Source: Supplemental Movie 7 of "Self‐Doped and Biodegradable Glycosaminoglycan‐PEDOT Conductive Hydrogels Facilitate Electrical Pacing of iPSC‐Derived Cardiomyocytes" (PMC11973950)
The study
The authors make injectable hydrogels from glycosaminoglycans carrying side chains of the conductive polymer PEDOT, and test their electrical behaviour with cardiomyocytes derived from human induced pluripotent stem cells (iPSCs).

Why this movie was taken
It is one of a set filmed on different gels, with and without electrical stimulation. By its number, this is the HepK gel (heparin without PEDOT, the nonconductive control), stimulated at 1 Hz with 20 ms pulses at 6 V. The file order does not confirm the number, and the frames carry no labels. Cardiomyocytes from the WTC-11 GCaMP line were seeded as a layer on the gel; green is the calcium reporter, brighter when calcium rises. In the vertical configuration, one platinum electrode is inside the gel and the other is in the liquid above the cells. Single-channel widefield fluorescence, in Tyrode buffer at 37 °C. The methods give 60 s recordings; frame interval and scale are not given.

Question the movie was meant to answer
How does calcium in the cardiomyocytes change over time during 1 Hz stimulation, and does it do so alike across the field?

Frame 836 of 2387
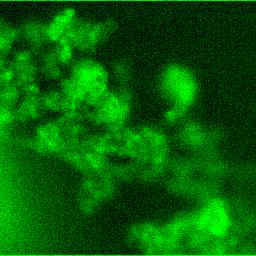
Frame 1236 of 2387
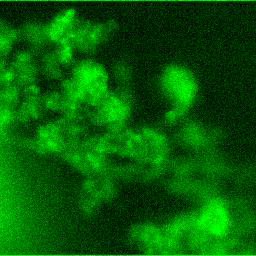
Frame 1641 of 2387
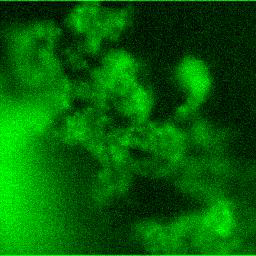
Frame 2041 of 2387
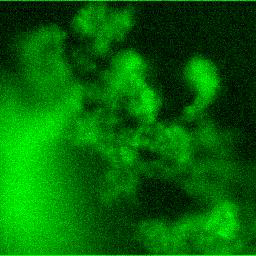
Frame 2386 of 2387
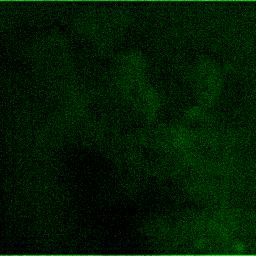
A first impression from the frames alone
The layer may be recoiling after losing an anchor, or may be pushed from the edge-glow side. Displacement is largest at the edge-glow side and fades toward the lower clump. The out-of-focus edge cells advance into the field along with the network, and the space between them narrows. A pull from the opposite side should move the far tissue most, and a stage shift should move everything equally. The pattern therefore fits either pre-stressed beating tissue shortening toward a remaining anchor after release, or an object on the edge side pushing it. The jerk followed by long creep suggests a yielding or failing attachment, with continued relaxation afterwards. If so, this is a failure of adhesion or gel under a beating human cardiomyocyte layer, caught without any break in rhythm.

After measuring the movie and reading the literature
Heart-cell layer gives way, beat by beat
After 33 seconds of beating in place, a human heart-cell layer stopped springing back after one contraction and then drew across the field, in steps that came mostly with its beats; a partner movie listed as having no electrical pulses shows the same, but what gave way lies out of view.

Two tests this reading needs cannot be run: beads in the gel, and a field wide enough to show the yielding edge. What failed, and why, is untested.

What is seen is firm. For 33 beats the layer beats in place. At the contraction peaking at frame 1317 it runs on by nearly 4 px and does not return; the following beats add 8, 8, 4.6 and 2.3 px at peak phase, then about 1 px each. Motion is graded, 45-52 px at the left and 9-11 px in the lower clump, so tissue shortens and a rigid shift does not fit. All 58 beat intervals stay equal.

The first reader offered recoil or push. I add that the motion is tied mainly to the beat. On a grid, the gain across the first four beats exceeds drift in diastole in 21 of 23 patches (78 of 92 patch-beats); the exceptions lie in the glow or in weakly textured places. Movie 8, listed as the unstimulated baseline of the same gel type, shows a like event: 18 of 19 usable patches (44 of 57 patch-beats), across diastoles of about 3 s. So neither pulses nor a knock is needed. Its first small step comes one beat before the large one.

One test came out weaker than I first reported. If a restraint is lost, each beat's stroke should grow. It does in 15 of 19 patches in Movie 8 but only 10 of 23 in the main movie (median 1.17-fold). A beating mass pushing from the left, where glowing tissue advances faster than the network, therefore remains possible in the main movie (17 %). I keep release followed by contraction-driven retreat at 70 %.

The event occurs in 2 of 6 movies including this one; a third creeps; three mostly stay put. Movies 7 and 8 may share one gel, so independent cases may be one. No claim about gel type follows; Fig. S5 even shows near-continuous HepK layers.

The paper reports that cells adhere poorly without fibronectin, but I found no account of retraction during recording. Released sheets are known to shrink and muscle layers to delaminate; only the filmed, beat-stepped event is left as new. It also warns the analyst: fixed-box peak/trough ratios change by motion, 3.26 to 1.42 at the balloon and 2.47 to 5.41 at the centre, against 3.38 to 3.53 and 2.53 to 3.24 when tracked. Network patches do rise when tracked too (3.99 to 4.90), so not all change there is motion. Whether the authors' traces were affected cannot be told.

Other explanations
1. A mass pushing from the edge-glow side: about 17 %. For: the glow's brightest point advances from about x=2 to x=42 between 1637 and 2357, against 19 px for the nearest network, and stroke rose in only 10 of 23 patches of the main movie. A beating mass that pushes would also step with the beat, so stepping alone does not exclude it. Against: Movie 8 has no such glow and moves in the same way; but pushing tissue outside that field is not excluded either. A loosened, folding tissue edge would be both release and push. 
2. Stage shift or knock: under 3 %. One vector does not fit in either movie, and gains follow beats. 
3. Stimulus as necessary cause (electrode jerk, gas, gel swelling): about 5 %. Against: Movie 8 is listed as unstimulated and beats irregularly every 3.5-4.4 s; the labelling rests on the numbering. The pulse is not visible, so pulse-to-jump delay is not measured. Pacing as a contributor is untested. 
4. Passive recoil of pre-stress as the main motion: about 5 %. It should continue in diastole; mostly it does not, but it contributes in some patches. 
5. Gel sliding or tearing rather than cell peeling: a variant of the best explanation, not separable. 
6. Focus or bleaching: real, but cannot give graded 9-52 px motion.

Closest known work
Nearest opened: PMC9299844: hiPSC-cardiomyocyte sheets deliberately released from thermoresponsive dishes lose their shape and shrink dramatically in diameter. Same: a released beating layer shortens on itself. Differs: release by cooling and pipetting, followed over hours to days. What is left as new is only the filmed moment of yielding and its beat-by-beat steps. 
PMC4924097 (opened): myotubes delaminate from fibronectin-printed PDMS within about a week, and engineered cardiac tissue lasts one week on PDMS against four on gelatin; not filmed beat by beat. 
PMC13378479 (opened): hiPSC-cardiomyocytes round up and detach from very soft fibronectin gel after dye loading; not stepwise. 
PMC6895104 (abstract only): image correlation of beating tissue; method only. 
Nine searches, titles and abstracts of open PubMed Central only, gave nothing closer.

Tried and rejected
Stage shift (rigid fit fails). Stimulus as necessary cause (Movie 8). Stroke enlargement as a strong sign of release in the main movie: tested on all patches and weak (10 of 23). A fixed reference in the field: the spot moves, and its track in a check was unreliable. A PEDOT effect: 2 of 2 PEDOT movies stable, but HepK gives 2 jerks, 1 creep, 1 mostly stable, with movies 7/8 and 5/6 perhaps sharing gels, and Fig. S5 shows good HepK coverage; no claim. Optical flow over the glow was not used (no texture). Part of the a check and a check printouts was cut off; the conclusions rest on a check.

